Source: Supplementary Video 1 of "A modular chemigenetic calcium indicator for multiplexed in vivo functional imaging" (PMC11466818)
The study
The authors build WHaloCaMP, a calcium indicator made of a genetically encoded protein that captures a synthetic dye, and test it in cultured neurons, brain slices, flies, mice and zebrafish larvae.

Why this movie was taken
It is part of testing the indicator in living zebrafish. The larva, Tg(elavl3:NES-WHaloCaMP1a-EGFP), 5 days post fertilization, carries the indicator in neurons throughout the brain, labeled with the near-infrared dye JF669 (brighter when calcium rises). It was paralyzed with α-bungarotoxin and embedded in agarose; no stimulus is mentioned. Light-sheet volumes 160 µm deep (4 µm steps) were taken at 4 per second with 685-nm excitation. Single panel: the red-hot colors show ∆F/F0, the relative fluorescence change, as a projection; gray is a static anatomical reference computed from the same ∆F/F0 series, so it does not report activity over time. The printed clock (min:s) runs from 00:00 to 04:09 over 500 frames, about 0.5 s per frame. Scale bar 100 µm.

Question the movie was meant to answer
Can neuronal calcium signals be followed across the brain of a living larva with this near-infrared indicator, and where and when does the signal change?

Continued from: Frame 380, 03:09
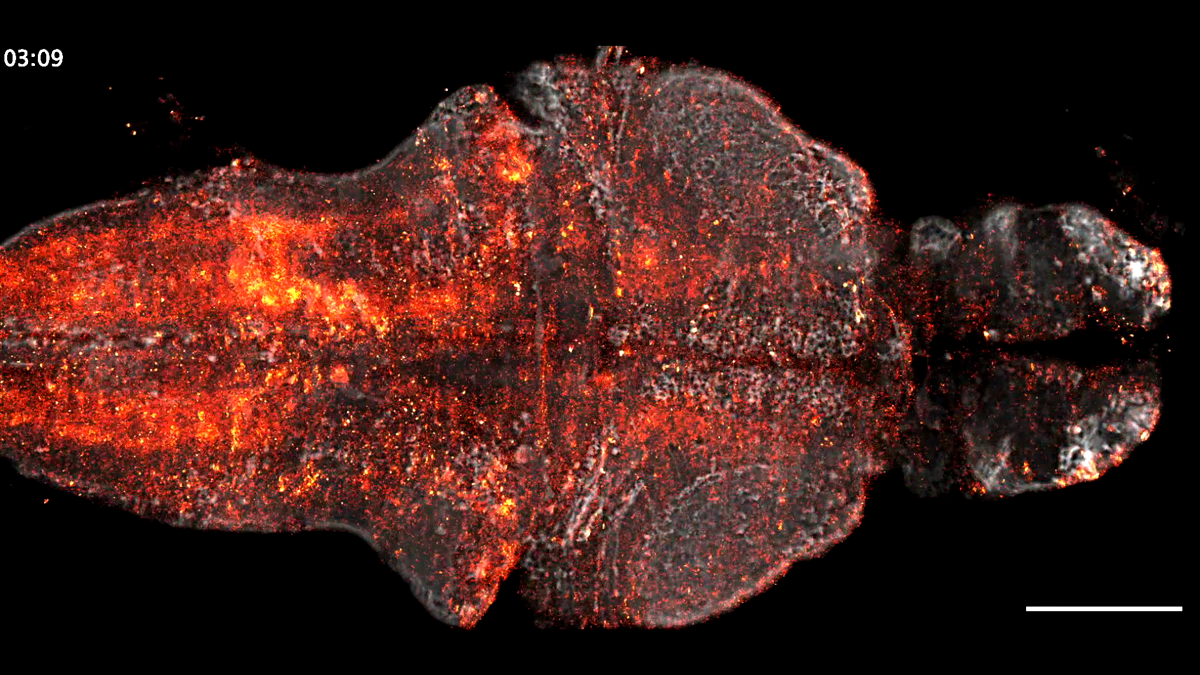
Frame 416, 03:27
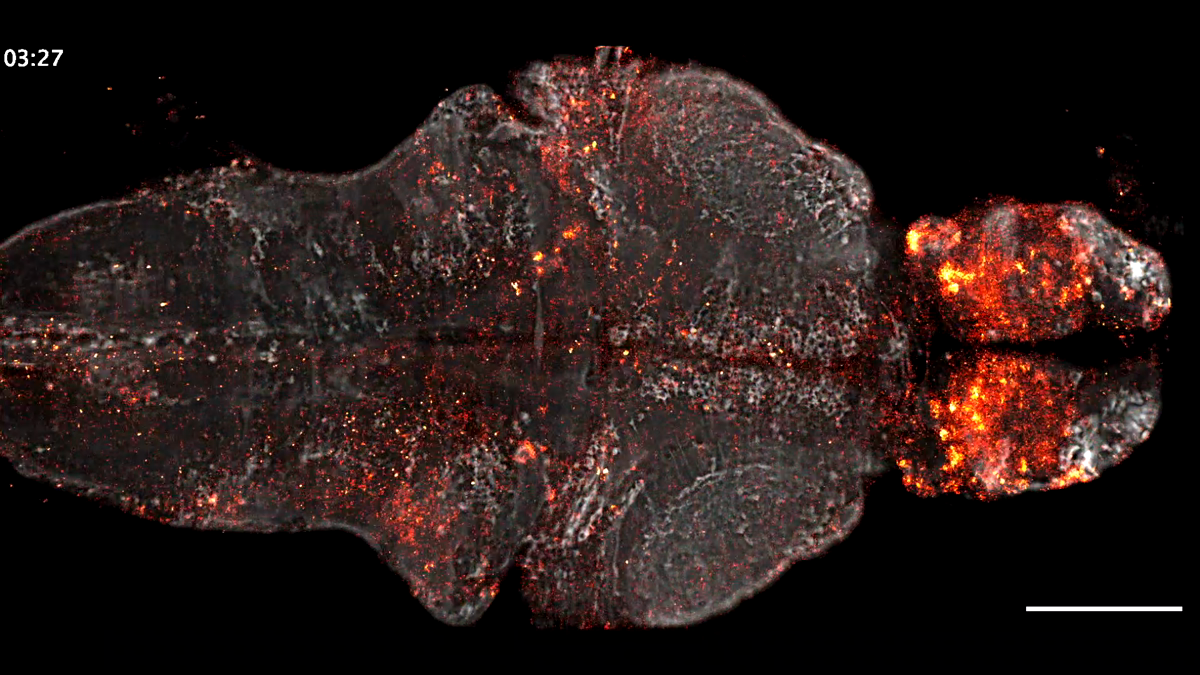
The hindbrain fires two further lopsided bursts and shuts down, leaving the forebrain as the most active region. After the 03:09 burst it is nearly quiet at 03:11, then bursts again at 03:12 and 03:13 with the favoured-side rostral group, while a caudomedial telencephalic cluster is active. Discrete recruitments, rather than one sustained state, therefore make up this event. By 03:15 hindbrain calcium has mostly cleared and the telencephalon is diffusely active.

At 03:16 a neuropil patch lights up in the favoured-side tectum without a hindbrain burst. Both putative habenulae rise from 03:18 to intense activity at 03:20, faster than their earlier build-up. The telencephalon rises with them. The opposite tectum fires compact patches at 03:20, and a weak bilateral hindbrain event follows at 03:21, in which a few compact medial cells opposite the formerly favoured side are brightest. This suggests the side bias has relaxed.

From 03:22 to 03:24 periventricular cells and neuropil fire strongly in the formerly favoured-side tectum, yet the hindbrain stays quiet through 03:27, so a tectal assembly is not sufficient to trigger a motor-like event.

The telencephalon dims at 03:24, then regains many active cells bilaterally by 03:27 as one putative habenula declines, consistent with partly independent drive.

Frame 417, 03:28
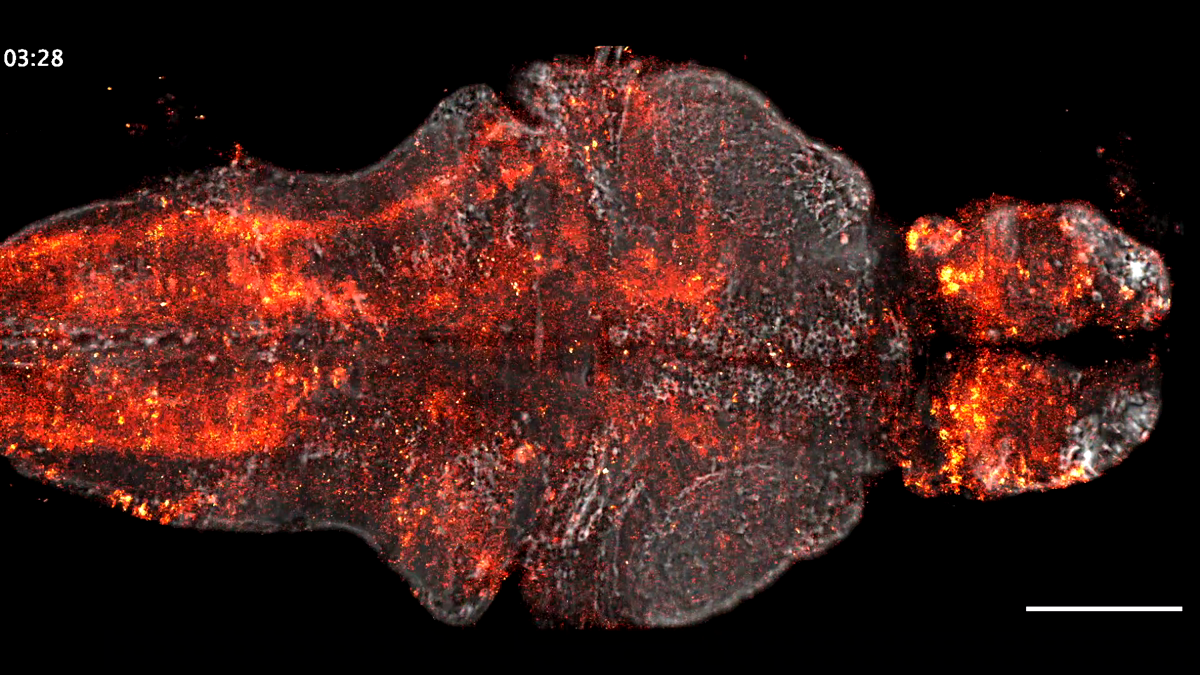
The premotor network goes from near silence to a strong bilateral calcium rise within about a second, so its neurons were recruited almost together, probably by shared input or recurrent excitation. Both caudal hindbrain halves fill with diffuse signal, strongest in lateral bands that are probably neuropil, while the midline stays low. One side leads: its medial rostral group, an oblique band reaching the cerebellum and its midbrain patch are all brighter, which could reflect a fictive turn. The other half adds a small cluster at its lateral edge.

No compact tectal assembly accompanies this onset, and both tecta were quiet at 03:27, so this event needed no immediate tectal trigger. The cerebellum opposite the stronger side was already weakly active, along with a few paramedian cells, but whether they contribute to ignition is unclear.

Telencephalic and putative habenular signal was high beforehand and largely persists. Since the 03:09 event began with both dim, their activity may set context but is not required.

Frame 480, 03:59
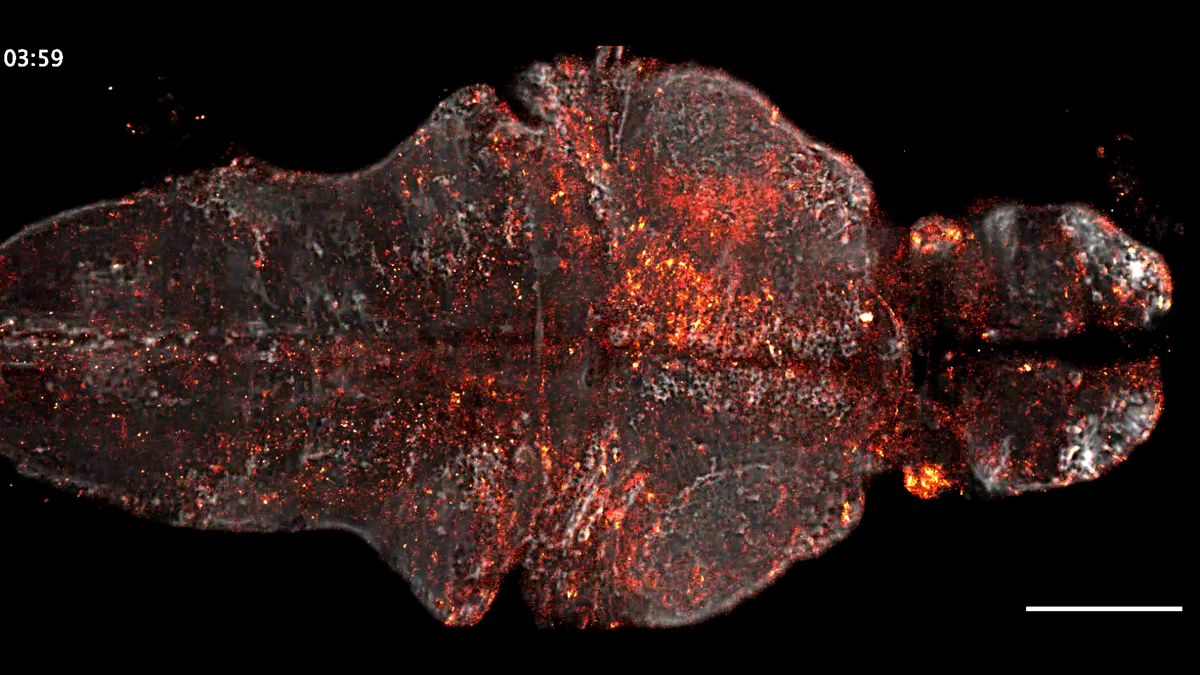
The premotor network keeps firing in repeated bursts, several of them overlapping with strong tectal assemblies. A bilateral burst at 03:30 brings back the leading side's rostral group and both cerebellar lobes. At 03:32 the opposite tectum fires cells and neuropil over a quiet hindbrain. After a faint hindbrain rise at 03:34, the leading-side tectum fires strongly from 03:35, surges again at 03:37 and 03:39, and bilateral hindbrain bursts accompany it at 03:37 and 03:39, each about half a second after a tectal surge. Tectal drive is plausible here, though both could share input.

Weaker bursts follow at 03:41, 03:42 and 03:46. From 03:48 to 03:51 three full bilateral bursts occur with the rostral group and midbrain patch but no compact tectal assembly beforehand, so the tectum is not needed. The hindbrain is then quiet until the largest tectal assembly of the movie so far builds from 03:55 and peaks at 03:56. About a second after that peak the hindbrain responds only moderately, so tectal strength does not set burst strength. By 03:59 the tectal signal is fading over a quiet hindbrain.

The telencephalon fluctuates, then falls after 03:50. Both putative habenulae rise together from 03:53 to intense activity by 03:57 while it stays low, again showing separate drive.

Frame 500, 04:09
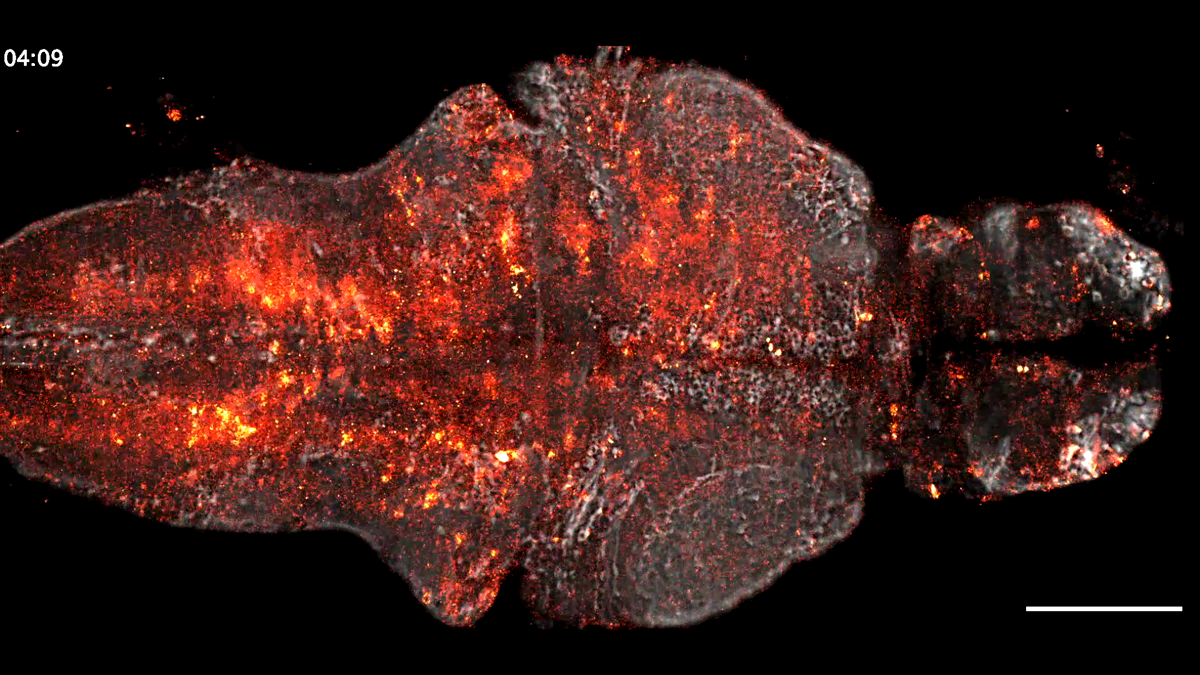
The hindbrain produces an isolated caudal burst and then a full motor-like event. By 04:01 the tectal assembly has mostly faded over a nearly silent hindbrain. A few medial rostral hindbrain cells activate weakly at 04:04. At 04:05 the caudalmost hindbrain fires intensely on both sides, in lateral bands and medial cells, while the rest stays quiet, the same pattern as at 00:36, 01:08 and 01:31. It decays almost to baseline by 04:07, so it is a separate event. A caudal hindbrain or spinal population could produce it, but its source is unseen.

At 04:08 weak diffuse signal appears in the caudal hindbrain with the medial rostral group. About half a second later patches of the same-side tectum and cerebellum and scattered rostral hindbrain cells on the opposite side light up. Both hindbrain halves, the cerebellar lobes and more of that tectum are strongly active at 04:09. The tectum joins before the hindbrain peaks, so this is not simply motor feedback; a shared arousal drive or mutual excitation would fit better.

Both putative habenulae, bright through 04:08, dim as recruitment peaks, although they stayed active at 03:28.

Clear responses after four minutes show that the indicator still follows brain-wide activity, without proving behaviour.

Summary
Firing neurons admit calcium through voltage-gated channels. Cytosolic WHaloCaMP1a-JF669 brightens as it binds calcium and dims as pumps and exchangers clear it. In this larva, activity alternated between local ensembles and bilateral hindbrain bursts, probably fictive motor commands, although no motor recording confirms this. About 60 clear bursts occurred, often 1–1.5 seconds apart in trains (00:07–00:11, 00:18–00:21, 00:32–00:37, 01:03–01:12, 01:50–01:55, 02:18–02:22, 03:48–03:51), so apparent plateaus were repeated recruitments. Most rose within half a second, and after isolated bursts the caudal neuropil typically lost more than half its signal in the next half second. Most were lopsided, led by a medial rostral group on the same side. At 00:36, 01:08, 01:31 and 04:05 the caudalmost hindbrain instead fired intensely on both sides, with the rostral group weak or silent, suggesting a different motor pattern or ascending spinal input. The tecta activated compact assemblies of periventricular cells and neuropil (01:20, 02:17, 02:35, 03:22, 03:56). The telencephalon and putative habenulae followed partly separate schedules.

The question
The movie answers this clearly for following regional signals and partly for where and when individual neurons or pathways act. Patchy signal at 00:00 becomes hindbrain-wide with tectal and cerebellar recruitment at 01:10, returns to scattered cells and a tectal assembly at 02:05, and becomes lopsided at 02:58. At 04:09 hindbrain, cerebellum and tectum are active while the putative habenulae dim, so changes remain detectable after four minutes and are regionally distinct. Specks outside the brain do not brighten with hindbrain bursts, which argues against whole-field movement or illumination change, but local motion cannot be excluded. The projection merges depths, and order within half a second is unresolved. Without simultaneous electrical or behavioural recording, or a calcium-insensitive control, ∆F/F0 cannot be converted to spikes.

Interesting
First, tectal assemblies sometimes preceded hindbrain bursts (01:24, 02:17–02:18, 02:35–02:36, 03:37), but this may be coincidence. In the tectum on the usual rostral side, 9 of 18 compact assemblies were followed by a burst within two seconds, against 44% expected when burst times were shifted; in the other tectum, 1 of 7. Several large assemblies (00:55, 01:20, 03:22) led to none for four seconds or more. In other larvae some spontaneous assemblies do precede tail movements (PMC6021757). Confidence in a causal link is low. Holographic stimulation of these cells during fictive swim recording would test it.

Second, the medial rostral group outlasted caudal activity: half a second after isolated bursts it kept about 71% of its signal, against 42% caudally. This could reflect persistent firing or slower calcium clearance in cell bodies. The favoured side switched clearly only around 01:50–01:53. Known turning neurons lie in rhombomeres 2–3 (PMC4841782), but a fixed asymmetry, including mounting or depth, could also favour one side. Confidence is high for persistence, low for circuit identity. Left and right motor nerve recordings with one-sided ablation would test it.

Third, the putative habenulae tended to dim 2–4 seconds after burst trains began (as at 00:06, 01:03, 02:36), more than expected from time-shifted data, although they also rose and fell without bursts. Motor-related inhibition or a shared internal state could explain this. The test was chosen after seeing the data, so confidence is low; anatomical registration, longer recordings and habenular silencing could test it.

